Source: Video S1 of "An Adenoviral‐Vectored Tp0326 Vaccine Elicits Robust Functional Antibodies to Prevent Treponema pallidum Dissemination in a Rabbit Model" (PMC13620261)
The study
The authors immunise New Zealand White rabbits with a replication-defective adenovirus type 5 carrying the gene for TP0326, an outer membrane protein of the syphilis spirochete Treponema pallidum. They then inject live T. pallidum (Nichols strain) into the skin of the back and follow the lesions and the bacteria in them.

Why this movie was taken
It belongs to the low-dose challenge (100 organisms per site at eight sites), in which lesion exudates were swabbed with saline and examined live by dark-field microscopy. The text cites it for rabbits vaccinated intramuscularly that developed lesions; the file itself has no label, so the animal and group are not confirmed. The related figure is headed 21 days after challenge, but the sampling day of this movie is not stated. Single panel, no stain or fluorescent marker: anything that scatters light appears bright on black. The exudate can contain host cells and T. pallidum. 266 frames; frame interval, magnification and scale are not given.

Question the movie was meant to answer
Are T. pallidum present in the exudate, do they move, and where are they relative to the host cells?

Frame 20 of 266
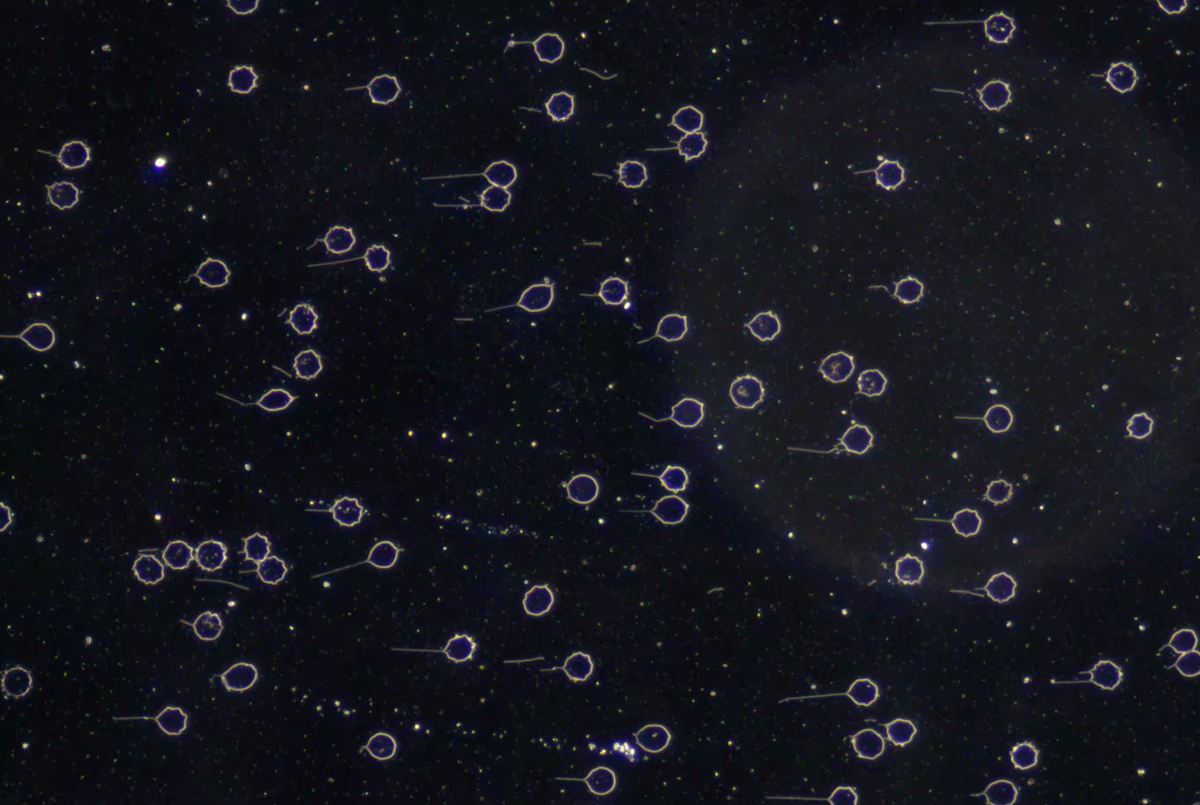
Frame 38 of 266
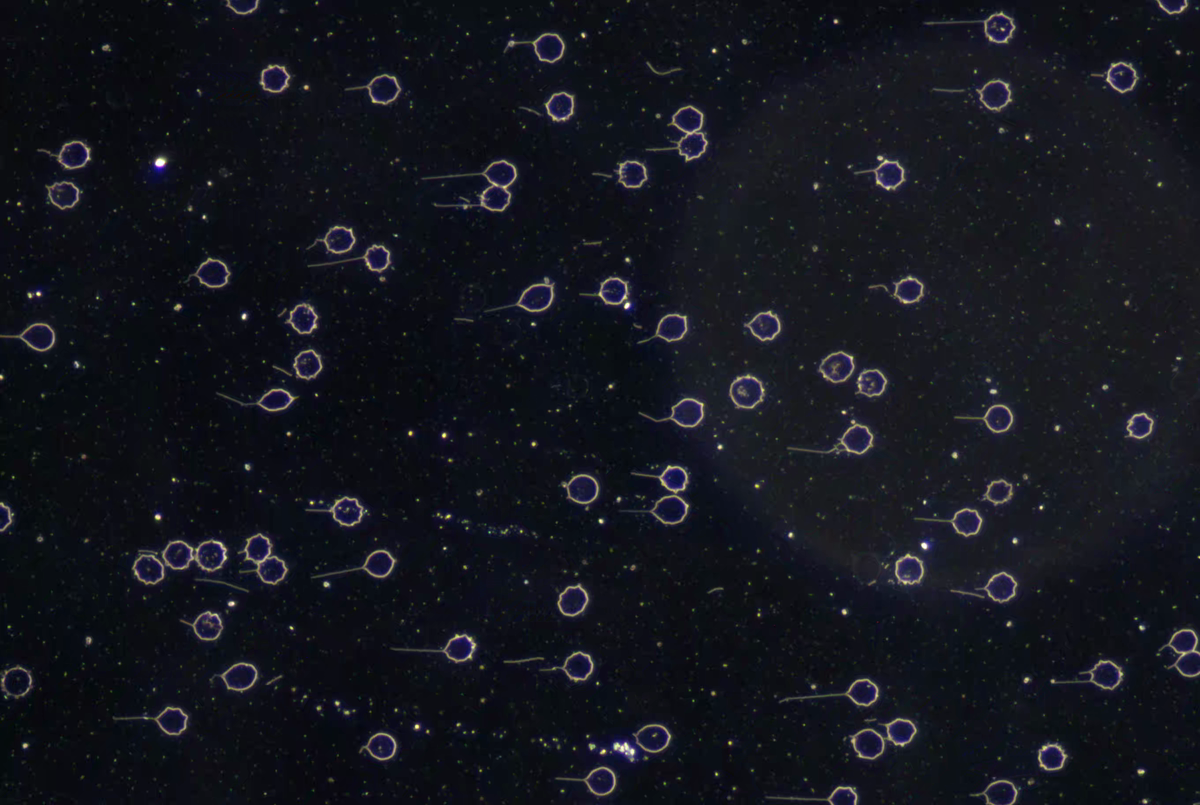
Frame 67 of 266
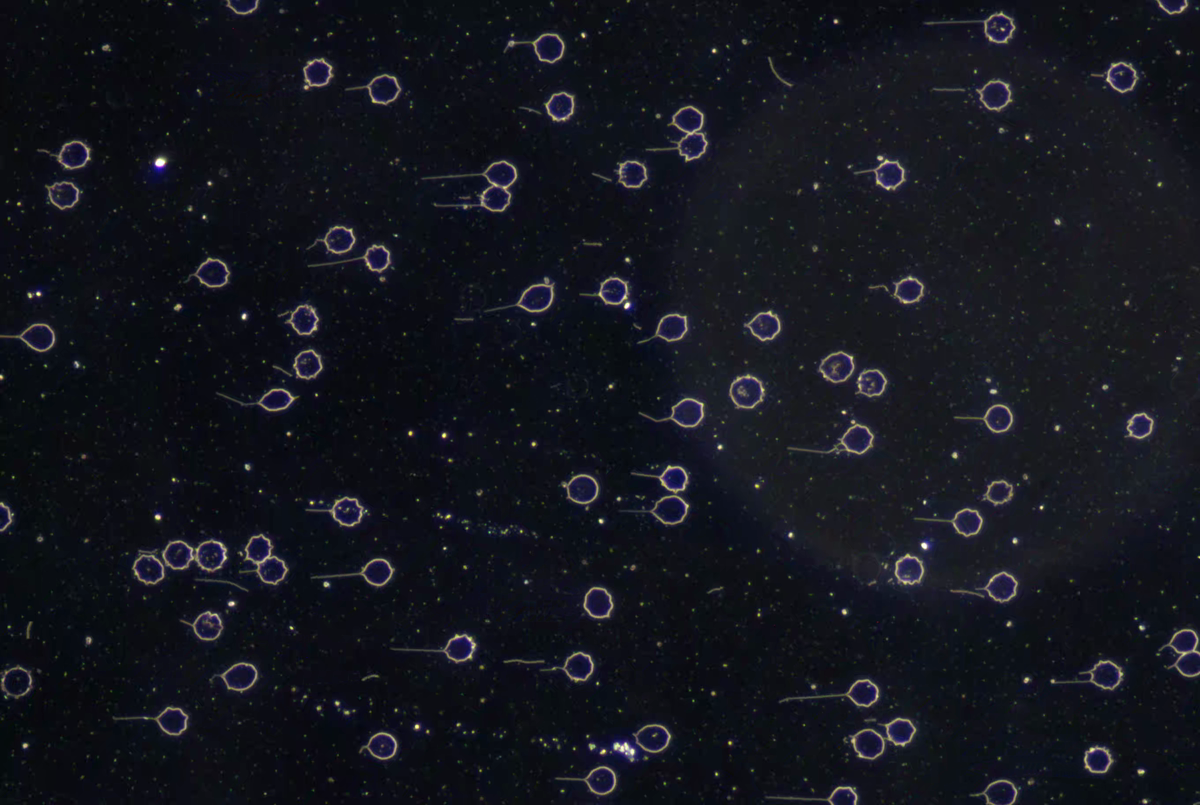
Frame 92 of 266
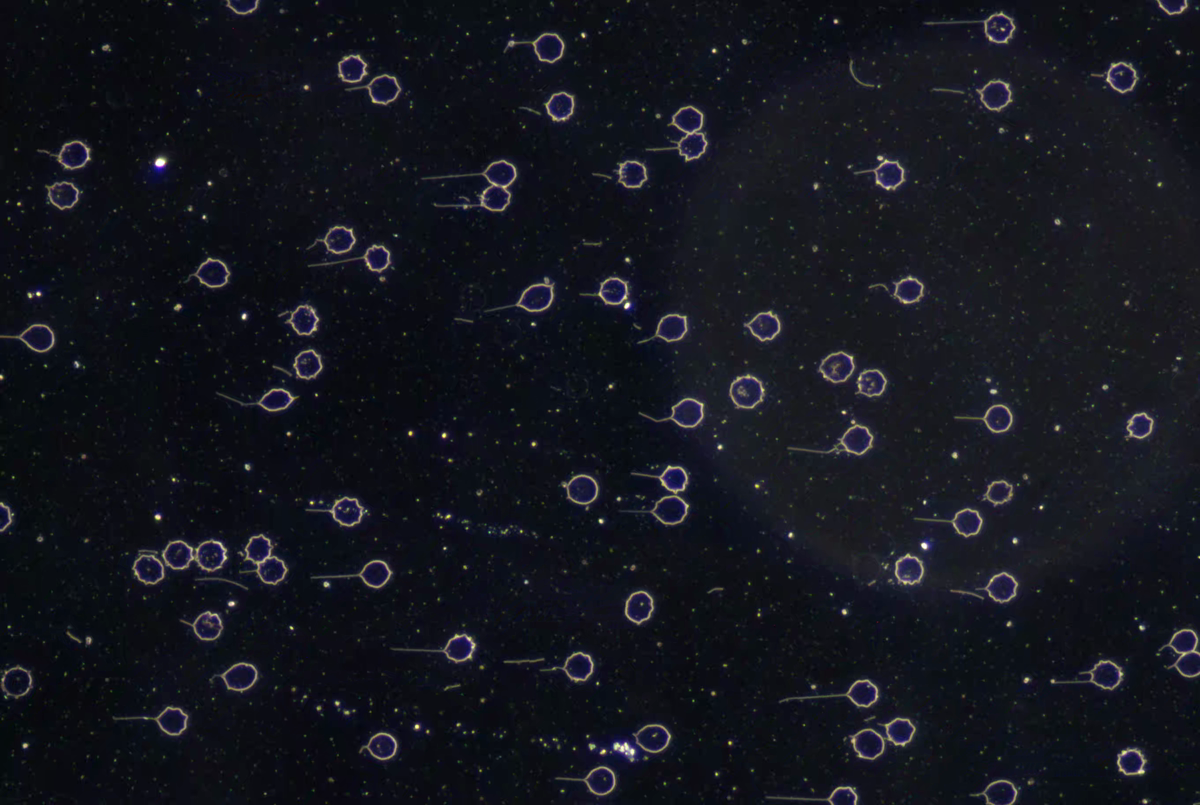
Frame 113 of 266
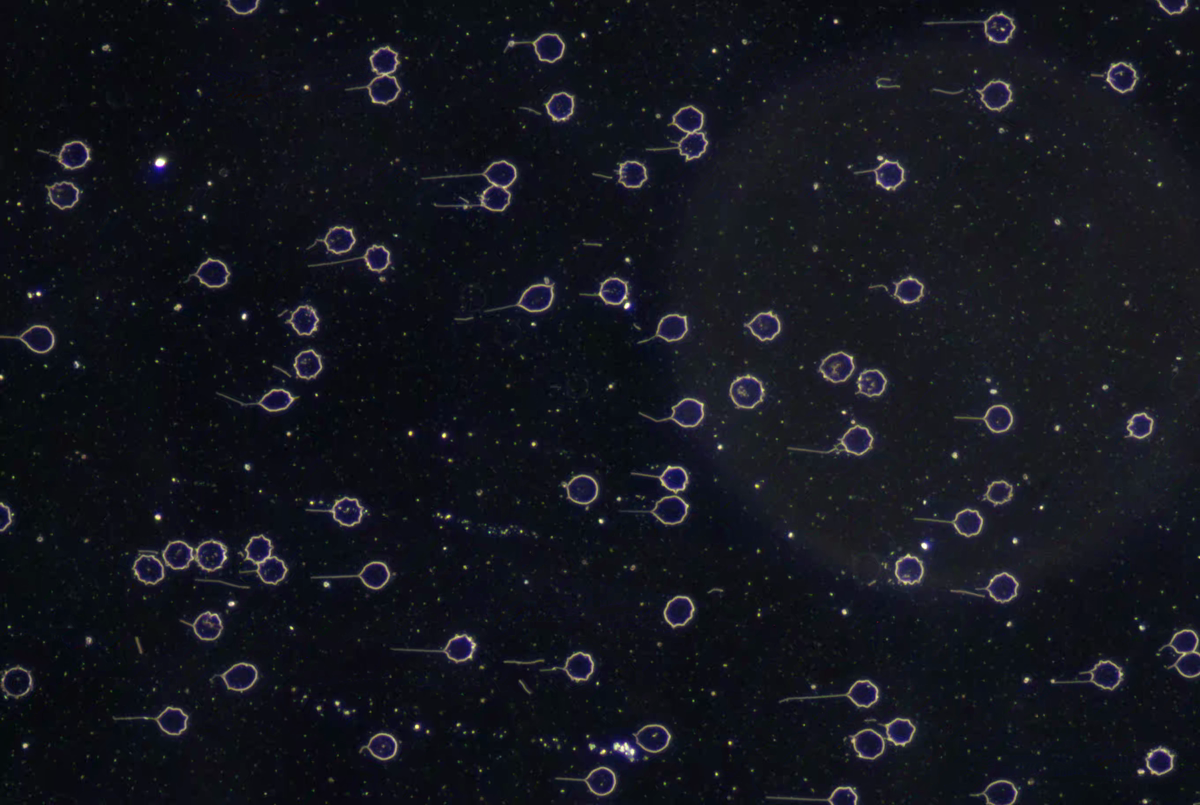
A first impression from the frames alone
A doubly moored cell loses one connection, rounds up, then its remaining thread slowly shortens against the current. The frames show the lemon-shaped cell become round in one step and then swing into line with the flow, while the upstream thread's far end stays fixed and the thread shortens. The two time scales are the notable part: cell shape recovers at once, but the thread shortens over tens of frames. Established work shows that red cells stuck to glass under shear can form membrane tethers, and slow retraction of membrane into the cell would fit that. A treponeme of fixed length would instead need to slide along the cell or be partly hidden under it. This is the best single test in the movie of what the threads are.

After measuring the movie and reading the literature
Cell loses one mooring; its other thread shrinks
One host cell held between two fine threads loses the downstream one, rounds up early, and is then drawn upstream against the current as its remaining thread shortens by a quarter, which looks more like a stretched strand relaxing than a bacterium of fixed length, though nothing in the movie labels the thread.

The deciding test, a host-membrane dye with an anti-treponemal label, cannot be run on this movie, and one indirect test failed its control. What follows concerns one cell of 52 tracked; none of 43 in the other movie did the same.

The movie shows saline swab exudate from a treponeme-challenged rabbit lesion. Many host cells sit on the glass with a fine thread at their upstream side. One is held at both poles and drawn into a lemon. For 19 frames it does not change. By frame 20 its downstream mooring has failed, leaving a stub, and the cell is nearly round. Over about 200 frames the upstream thread shortens from 63 to 46 pixels about a fixed far end and swings into line with the current. The cell travels upstream while free cells drift downstream, and the stub shrinks into the rim. Twelve other threads with measurable length changed by factors of only 0.97 to 1.09.

One claim needs correcting. The single-step rounding coincides with missing time: three free cells jump about nine ordinary intervals between frames 19 and 20, and the second movie jumps at the same place. The speed of rounding is unknown. The contrast between shape and thread survives in weaker form: beyond the gap 74% of the shape change is finished but only 12% of the shortening.

The thread also roughly doubles in line brightness. A strand that thickens as its load falls would do this. Against that, one control thread brightened 1.36-fold with almost no shortening, and the target also turned by 20 degrees, so brightening is supportive rather than decisive. No filament appears inside the cell, but two free filaments meant as positive controls slid round cell edges instead of crossing them, so that absence carries no weight. Threads on cells are stiller than filaments not joined to cells; tension alone could explain it.

The best explanation is a host-cell membrane tether relaxing after losing part of its load, at about 0.75. A fixed-length treponeme sliding under or into the cell remains at about 0.15. Composition and cause are inferred.

Tethers on glass-adherent red cells under shear are established, as are load-bearing tether breaks in neutrophils: a new case of a known kind. Its interest is context. The paper cites this movie as clear evidence of internalised treponemes, and the text read does not discuss tethers. Figure 7d could not be opened. This event does not disprove internalisation elsewhere; it suggests that a thread entering a cell need not be a treponeme.

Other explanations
(1) Treponeme of fixed length sliding along or under the cell, or being taken in: about 0.15. For: treponeme-like length if the cell is about 6-7 um (inferred scale); free filaments of 30-40 px nearby; the rim could hide part of one and the interior test has no power. Against: plateau, loss of beading, brightening along the visible thread, shrinking stub, timing with release. (2) Apparent shortening from rotation or tilt: about 0.03. In-plane rotation is corrected; tilt alone would need about 43 deg (46/63) with the far end on glass and unchanged measured width (2.5 px); centre distance also falls 24%. The thread turns about 20 deg, so part of the brightening may be angular; this was not separated, although brightness rose 121 to 165 over the last 6 deg. (3) Missing frames or compression: accepted for the 'single step', rejected for the shortening, which continues over 200 frames. (4) Fibrin or mucus elastic strand: about 0.07; explains shortening, less well the conical neck and the stub drawn into the cell. (5) Changing current: a contributor at most; no other tracked cell moved comparably.

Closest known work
Nearest opened: PMC8228733, a review of red-cell tethering. It cites Hochmuth et al. for red cells adhered to glass in shear forming tethers that lengthen above about 0.15 Pa, and Franco et al. for racket-like cells and long tethers in Gaucher disease. Same: glass-adherent cells, tail on the upstream side, tether under flow. Left as new: shortening after a second mooring fails, not found in the passages read, and its setting in syphilis lesion exudate. The primary papers were not opened. PMC4928115 (opened), rolling neutrophils: breaking one load-bearing tether makes the cell jump FORWARD; it also cites spontaneous neutrophil tether retraction (not opened), so retraction itself is not new. Differs: leukocytes on P-selectin, upstream tether broken. PMC12413778 (opening only): live treponemes by phase contrast. PMC5633599 (opening only): T. pallidum phagocytosis by human macrophages.

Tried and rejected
Instant shape recovery: unresolved because of missing time at 19-20. Hidden-filament test: no positive control, withdrawn as evidence. Brightening as a unique sign: weakened by control G (x1.36) and D (x1.23) with almost constant length. Thread K as a mirror case (lengthening and dimming): lengthened x1.09 but dimmed only x0.96, after first brightening from 120 to 130, so not used. Crashes: first tracker, part of a check. Cell-end detection failed or jumped in checks and was replaced by the mask method; thread M still has no usable length. The cv in a check is contaminated by a bright granule. Frames 249-251 show a compression refresh, excluded from fits. Searches for misread filaments in dark-field blood or exudate found none.

